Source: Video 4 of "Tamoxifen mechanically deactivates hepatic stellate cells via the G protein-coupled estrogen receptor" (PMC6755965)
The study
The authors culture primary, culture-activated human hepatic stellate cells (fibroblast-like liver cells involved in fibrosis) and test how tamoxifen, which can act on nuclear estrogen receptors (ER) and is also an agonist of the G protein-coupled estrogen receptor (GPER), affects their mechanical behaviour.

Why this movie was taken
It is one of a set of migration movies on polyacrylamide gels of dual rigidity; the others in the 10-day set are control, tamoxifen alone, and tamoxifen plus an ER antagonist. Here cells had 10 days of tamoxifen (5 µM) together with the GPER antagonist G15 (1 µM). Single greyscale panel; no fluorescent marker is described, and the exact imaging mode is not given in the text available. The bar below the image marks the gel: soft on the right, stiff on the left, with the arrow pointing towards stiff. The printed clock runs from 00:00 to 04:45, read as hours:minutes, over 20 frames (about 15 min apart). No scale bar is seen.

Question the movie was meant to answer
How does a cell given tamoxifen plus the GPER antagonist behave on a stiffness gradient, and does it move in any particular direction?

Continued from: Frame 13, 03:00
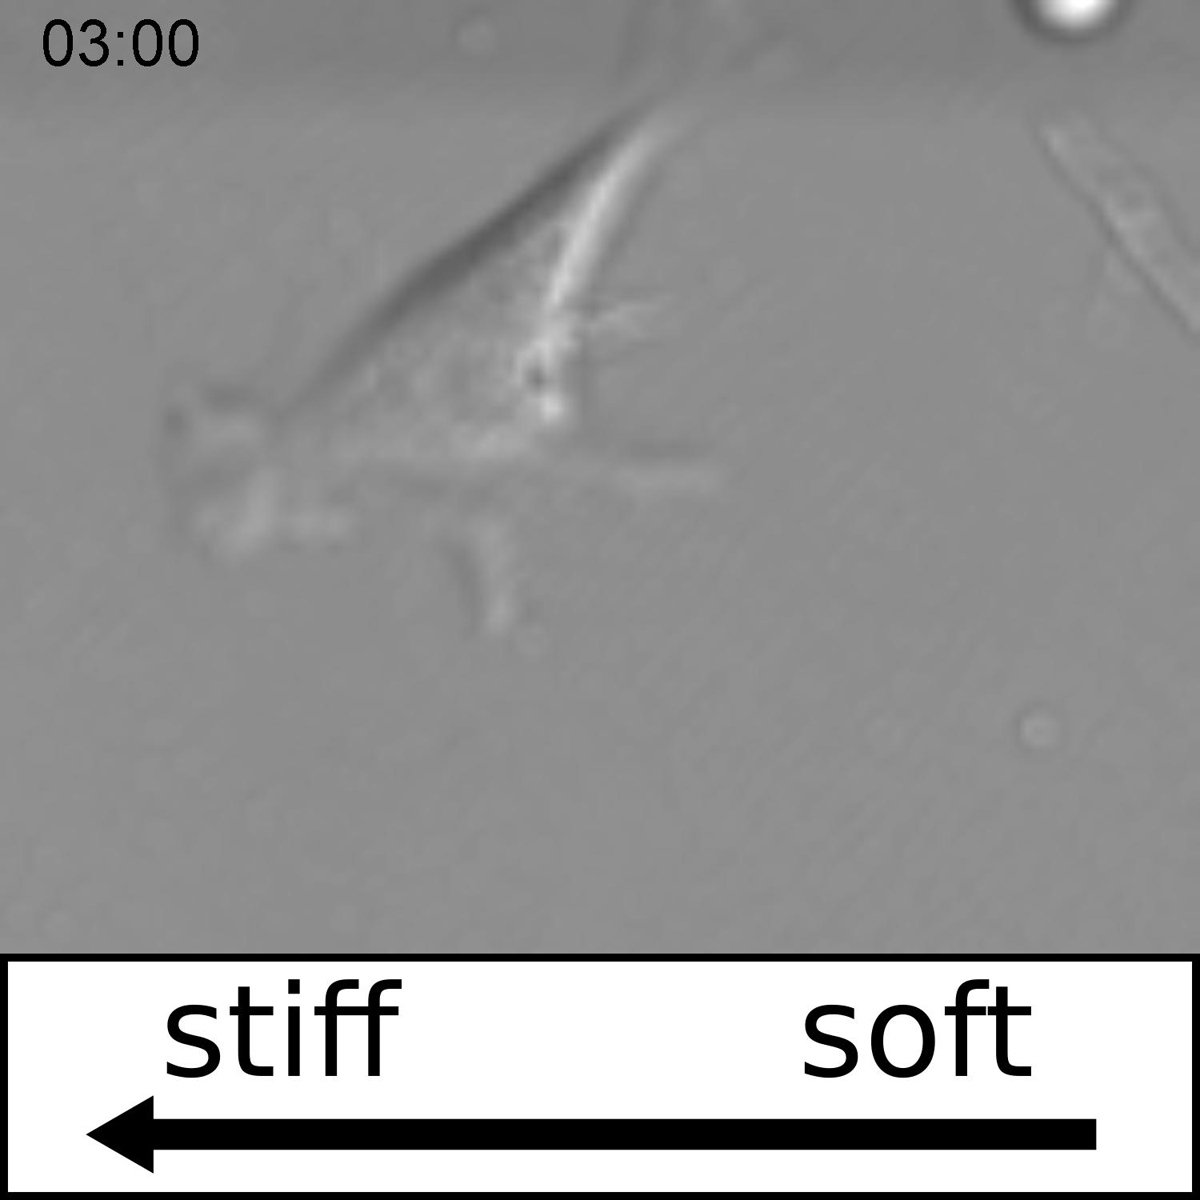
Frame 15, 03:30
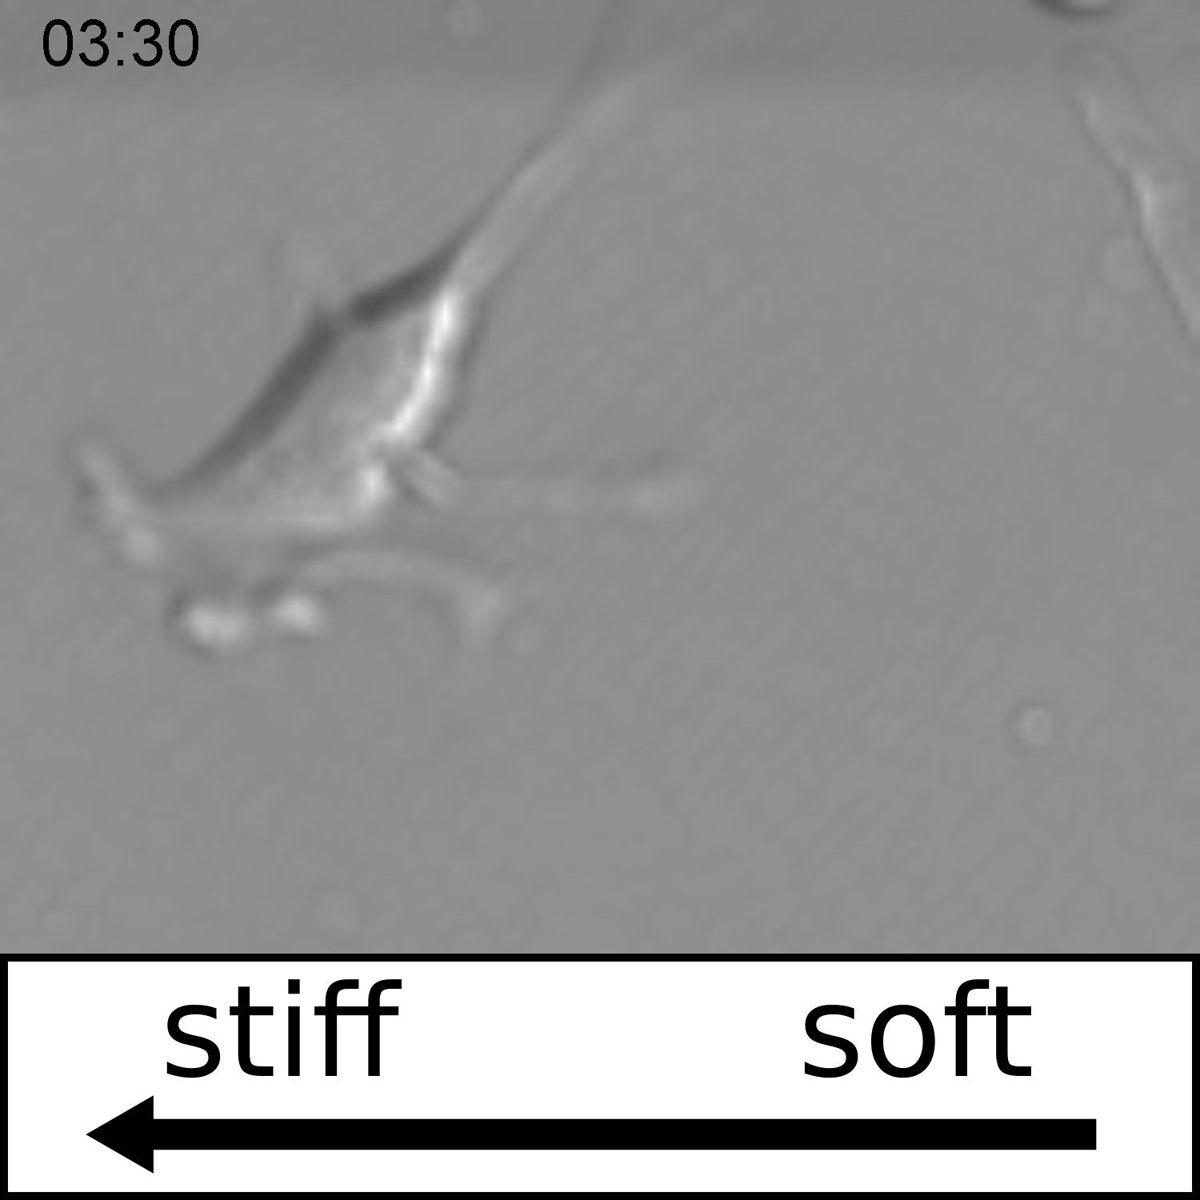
The cell is now migrating as a whole, mostly toward stiff gel but also across the gradient, and its body keeps pace with its front. Field drift is very small, so this is real displacement. By 03:15 the front has thickened into rounded ruffles; by 03:30 these have split into an arm reaching stiffward and lobes on the flank, so actin assembly probably still has two competing sites.

The far trailing end, wide until 03:15, has drawn out into a long, thin tail as the body pulls away. This suggests actomyosin is hauling the bulk forward faster than the rear adhesions let go. The fine soft-side strands have collapsed into a short stub, consistent with released retraction fibres. The kink in the stiff-facing edge may mark a local attachment.

The soft-side process still holds its tip nearly fixed while its base moves away, and the flank process now does the same, so both act as anchored trailing processes. That strengthens the case for persistent stiffward movement, though still in one cell.

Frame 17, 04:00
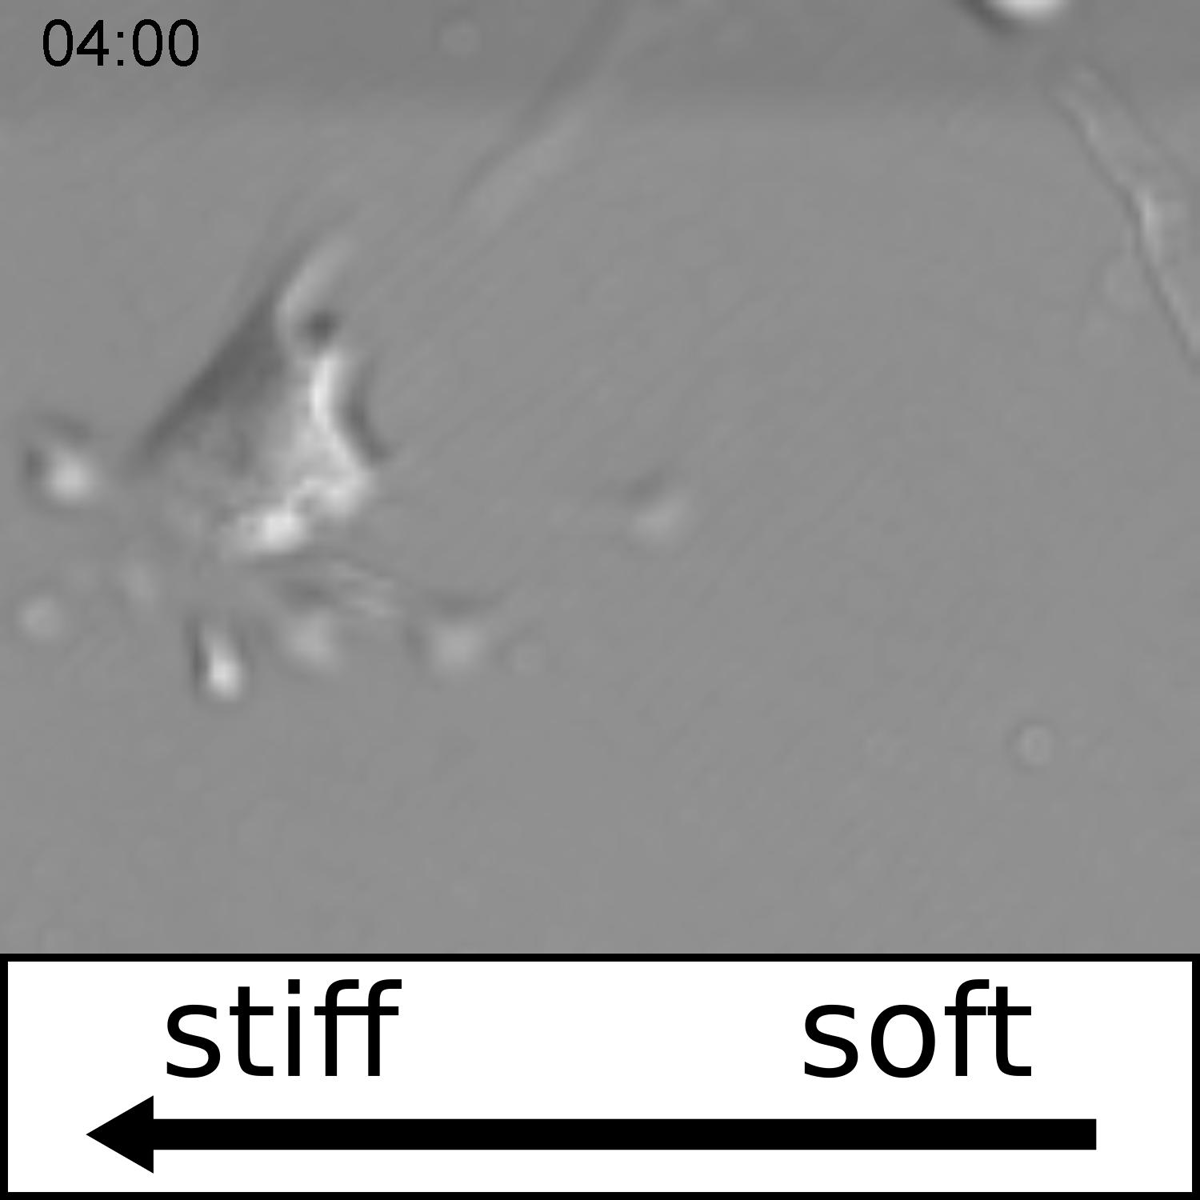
The cell is pulling its rear in toward stiff gel and becoming more compact. After allowing for a small field drift across the gradient, the body moves stiffward by roughly a fifth of its length. The long tail fades first near the body, and by 04:00 a gap separates it from the faint strand left behind. The rear has probably let go or thinned to retraction fibres, with actomyosin then drawing the freed corner in.

The former kink becomes a sharp corner, then a short process, while the edge behind it caves inward. This supports the local attachment I suspected. The soft-side process leaves an isolated, nearly stationary tip as its connecting strand fades, again consistent with an adhesion outlasting its link to the body.

The front advances less than the rear. Its stiffward arm rounds into a knob, new faint tips appear nearby, and one flank lobe lengthens while the other fades. Actin assembly is therefore probably spread over several unstable sites, more than the two I proposed, even as the body keeps moving stiffward.

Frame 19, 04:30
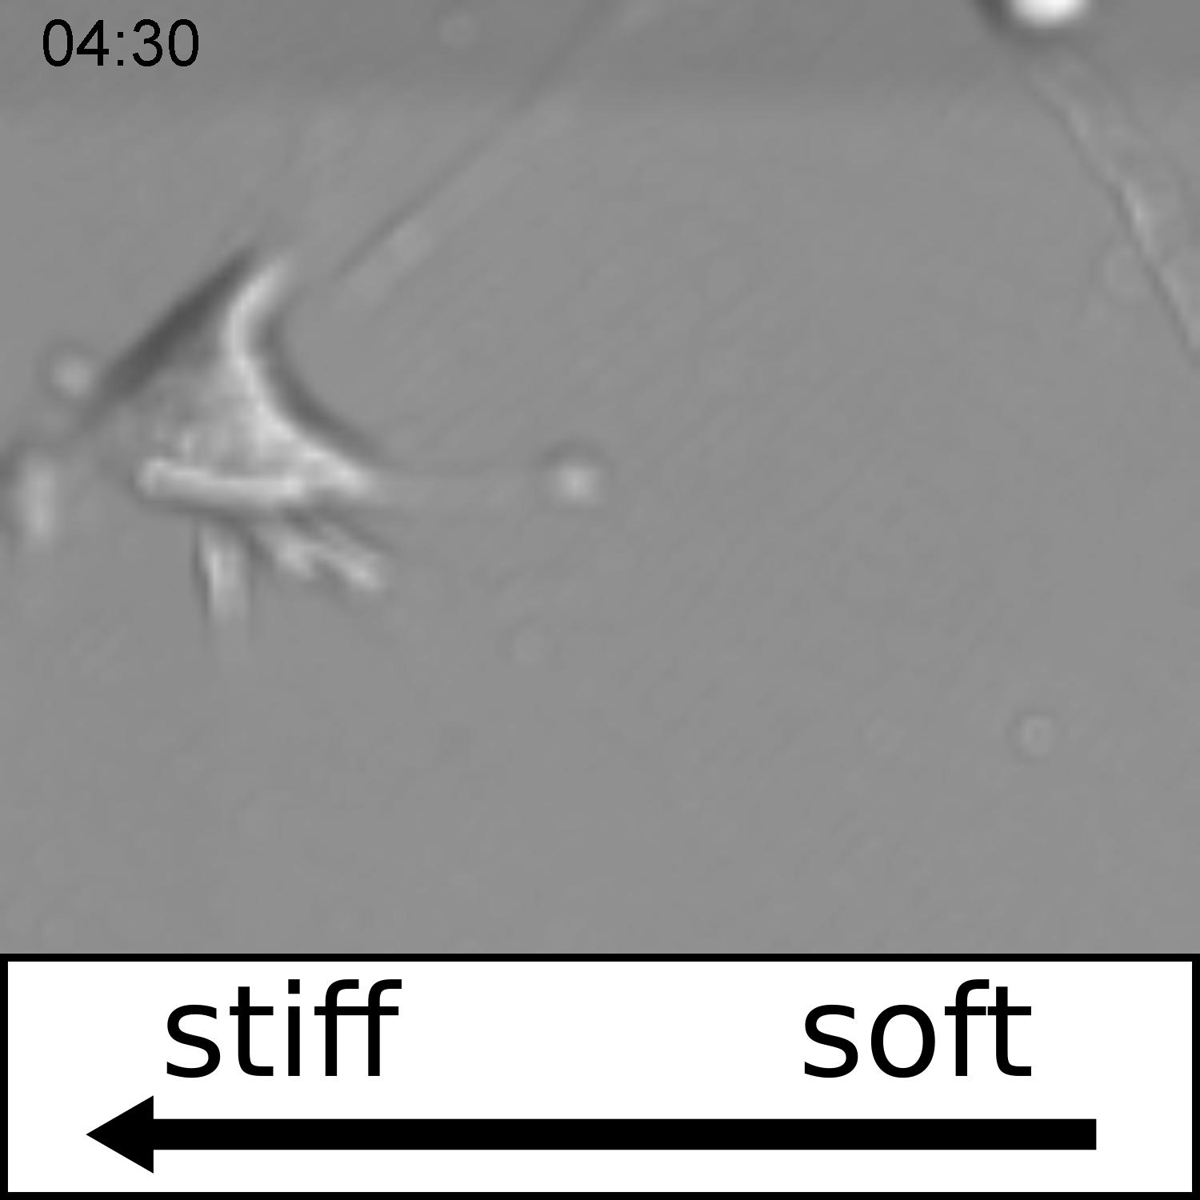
The cell is tightening its rear between a few anchored points while creeping on toward stiff gel. After allowing for the small field drift, the body shifts modestly stiffward and away from the flank, while its soft-side corner stays nearly in place. The ragged soft-facing edge becomes a smooth inward arc and the flank edge straightens. This is the shape expected when actomyosin tension pulls a free edge between adhesions.

The flank processes look joined to the body again by 04:15, then shorten by 04:30, so probing there is being withdrawn. At the stiff side a small rounded knob stays beside the body, while a longer tip has reached the limit of the view, so how far the front now extends is unknown.

The soft-side tip, slow until 04:15, then moves clearly toward the body with a faint strand joining it, so it probably never lost its link and its adhesion is now slipping. The upper tail is also a taut, straight line with a narrower gap to the body, so my reading at 04:00 that the rear had let go was probably premature. Incomplete rear release may be slowing the advance.

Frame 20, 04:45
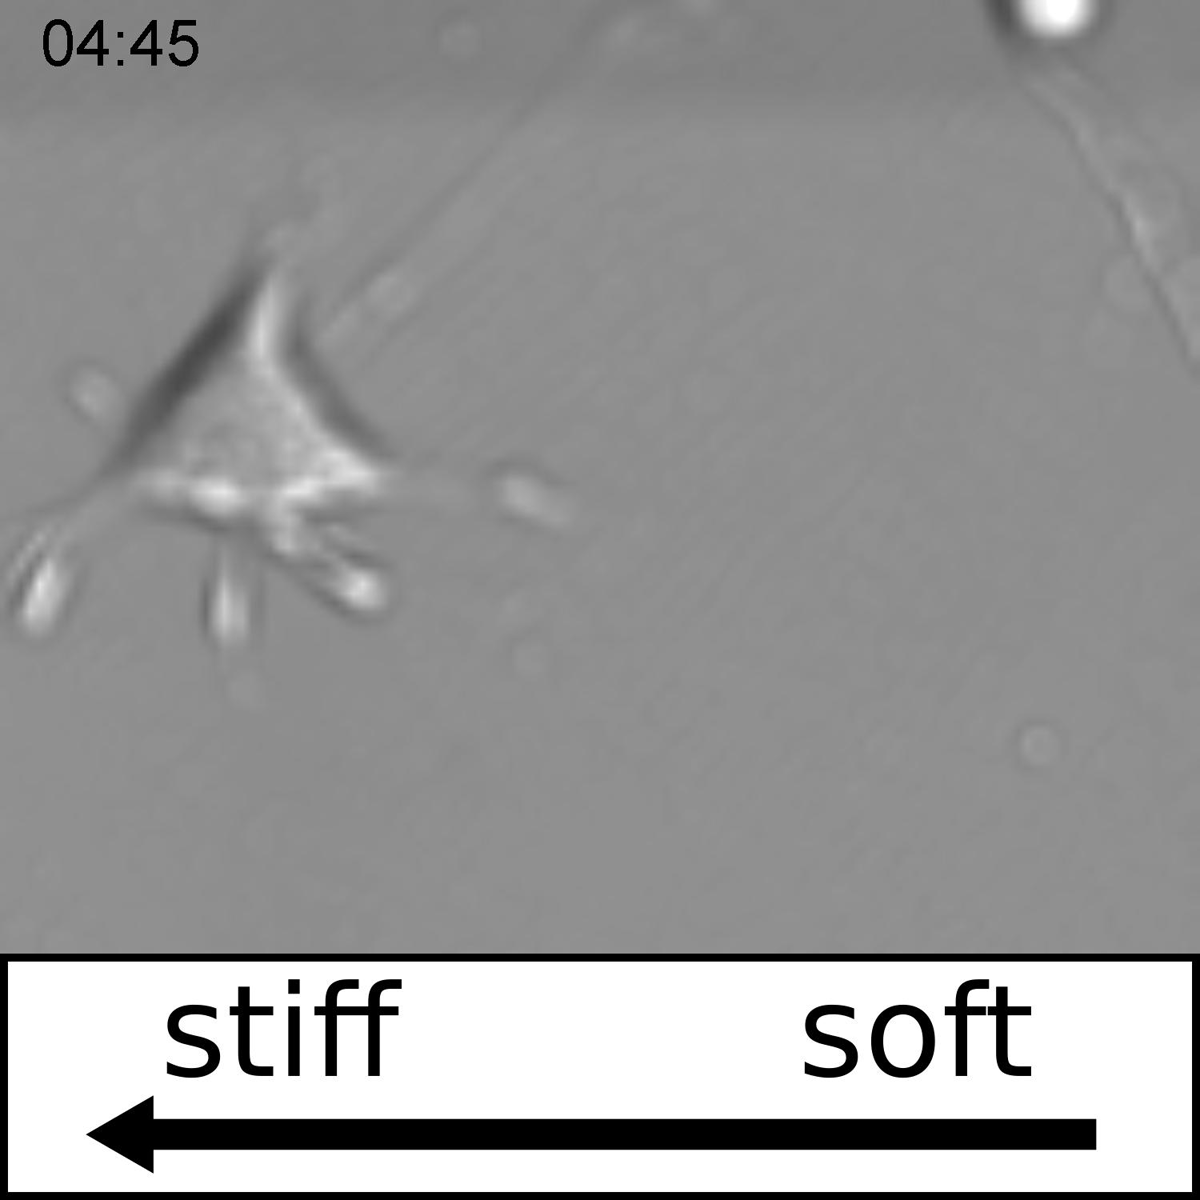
The cell has paused its stiffward advance, at least for this interval, and swung its stiff-side process across the gradient. After allowing for field drift, the body's bulk holds its place or slips slightly back toward soft gel. The stiff-side corner draws down into a thin process whose thickened tip lies farther toward the flank, by about a third of the body's width, than the tip seen at the limit of the view at 04:30. If these are the same tip, its anchor slid or regrew within 15 minutes. Fine strands beside it still run to the limit of the view, so some forward reach may be hidden. The small knob on the stiff side hardly moves. The flank processes gain rounded, thicker ends but barely lengthen, so the withdrawal I noted at 04:30 has not continued.

The soft-facing arc flattens and the taut flank edge breaks into segments, which suggests that contractile tension is being redistributed between anchors. The soft-side tip keeps moving toward the body, supporting a slipping adhesion, while the upper tail persists.

Over the whole movie, this cell made a net move toward stiff gel, with sideways drift and changes of front. That is compatible with durotaxis under GPER blockade, but needs many cells and the matched controls.

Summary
An activated stellate cell moves by extending actin-driven protrusions, gripping the gel through integrin adhesions, and pulling with actomyosin while its rear releases. Stiffer gel can bias this cycle because adhesions there resist the pull; in the related pancreatic stellate cells, durotaxis needs focal adhesion kinase and myosin II (PMC5451433). Here the molecular steps are inferred, as nothing is labelled.

From 00:00 to 01:15 the cell was compact, put out short-lived processes and turned its long axis, with little travel. From 01:30 to 02:15 it extended a ruffled sheet toward stiff gel and across the gradient, and its body moved about half a starting cell width stiffward. The body then nearly stopped until 02:45 while it flattened into a triangle. From 02:45 to 04:00 the whole cell moved stiffward, leaving long trailing processes whose tips held on. From 04:00 to 04:30 its rear edge drew into an arc between anchors, and the advance slowed. By 04:45 it had paused, its stiff-side process swung across the gradient, with a soft-side tip slipping inward and the upper tail persisting.

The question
The movie answers it partly. This cell stayed motile and moved toward stiff gel: compared with 00:00, its body at 04:45 lies roughly two starting cell widths stiffward, with a smaller sideways shift, far exceeding field drift. More than half of this came between 02:45 and 04:00. The path was net directional but neither steady nor straight. In the matched 10-day movies, the control cell also moves far toward stiff, whereas the tamoxifen cell shifts less than half its width, toward soft, and the cell with tamoxifen plus the ER antagonist stays almost in place. That pattern fits tamoxifen acting through GPER rather than nuclear ER, with G15 preserving durotaxis. The study's own summary movie reports that the GPER antagonist also restores the traction force, cell stiffness and force response that tamoxifen lowers, and pancreatic stellate cells behave similarly (PMC6322386). Still, each durotaxis movie follows one cell, the starting shapes differ, and one cell could travel this way by chance; showing that G15 is responsible needs many tracks per condition.

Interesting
First, net travel began only as the cell spread. Spreading may be needed to build adhesions that sense stiffness, or the cell may have been recovering from recent rounding. The sequence is clear, the cause uncertain. Longer recordings on uniform and dual-rigidity gels, with labelled paxillin, could separate these.

Second, the front rounded into a knob at 02:30, and processes had thick, rounded ends from 03:30 to 04:45. These may be retracting, poorly attached tips, blebs, or fresh ruffles; my confidence is low. Imaging actin, membrane and adhesions together, with traction force microscopy and mild myosin inhibition, would test whether contraction forms them.

Third, what is probably a neighbouring cell's process enters on the soft side at 02:30, pointing toward this cell, swings aside by 02:45 and remains at 04:45. No contact is visible, and the cell had already polarised stiffward by 02:15, so the visible process did not start the movement. The main run did follow its arrival, so a neighbour could still have biased it through gel strain or secreted cues. I am fairly sure of its presence, not of any influence. Tracking isolated cells, and cells with neighbours on the stiff side, would test this.

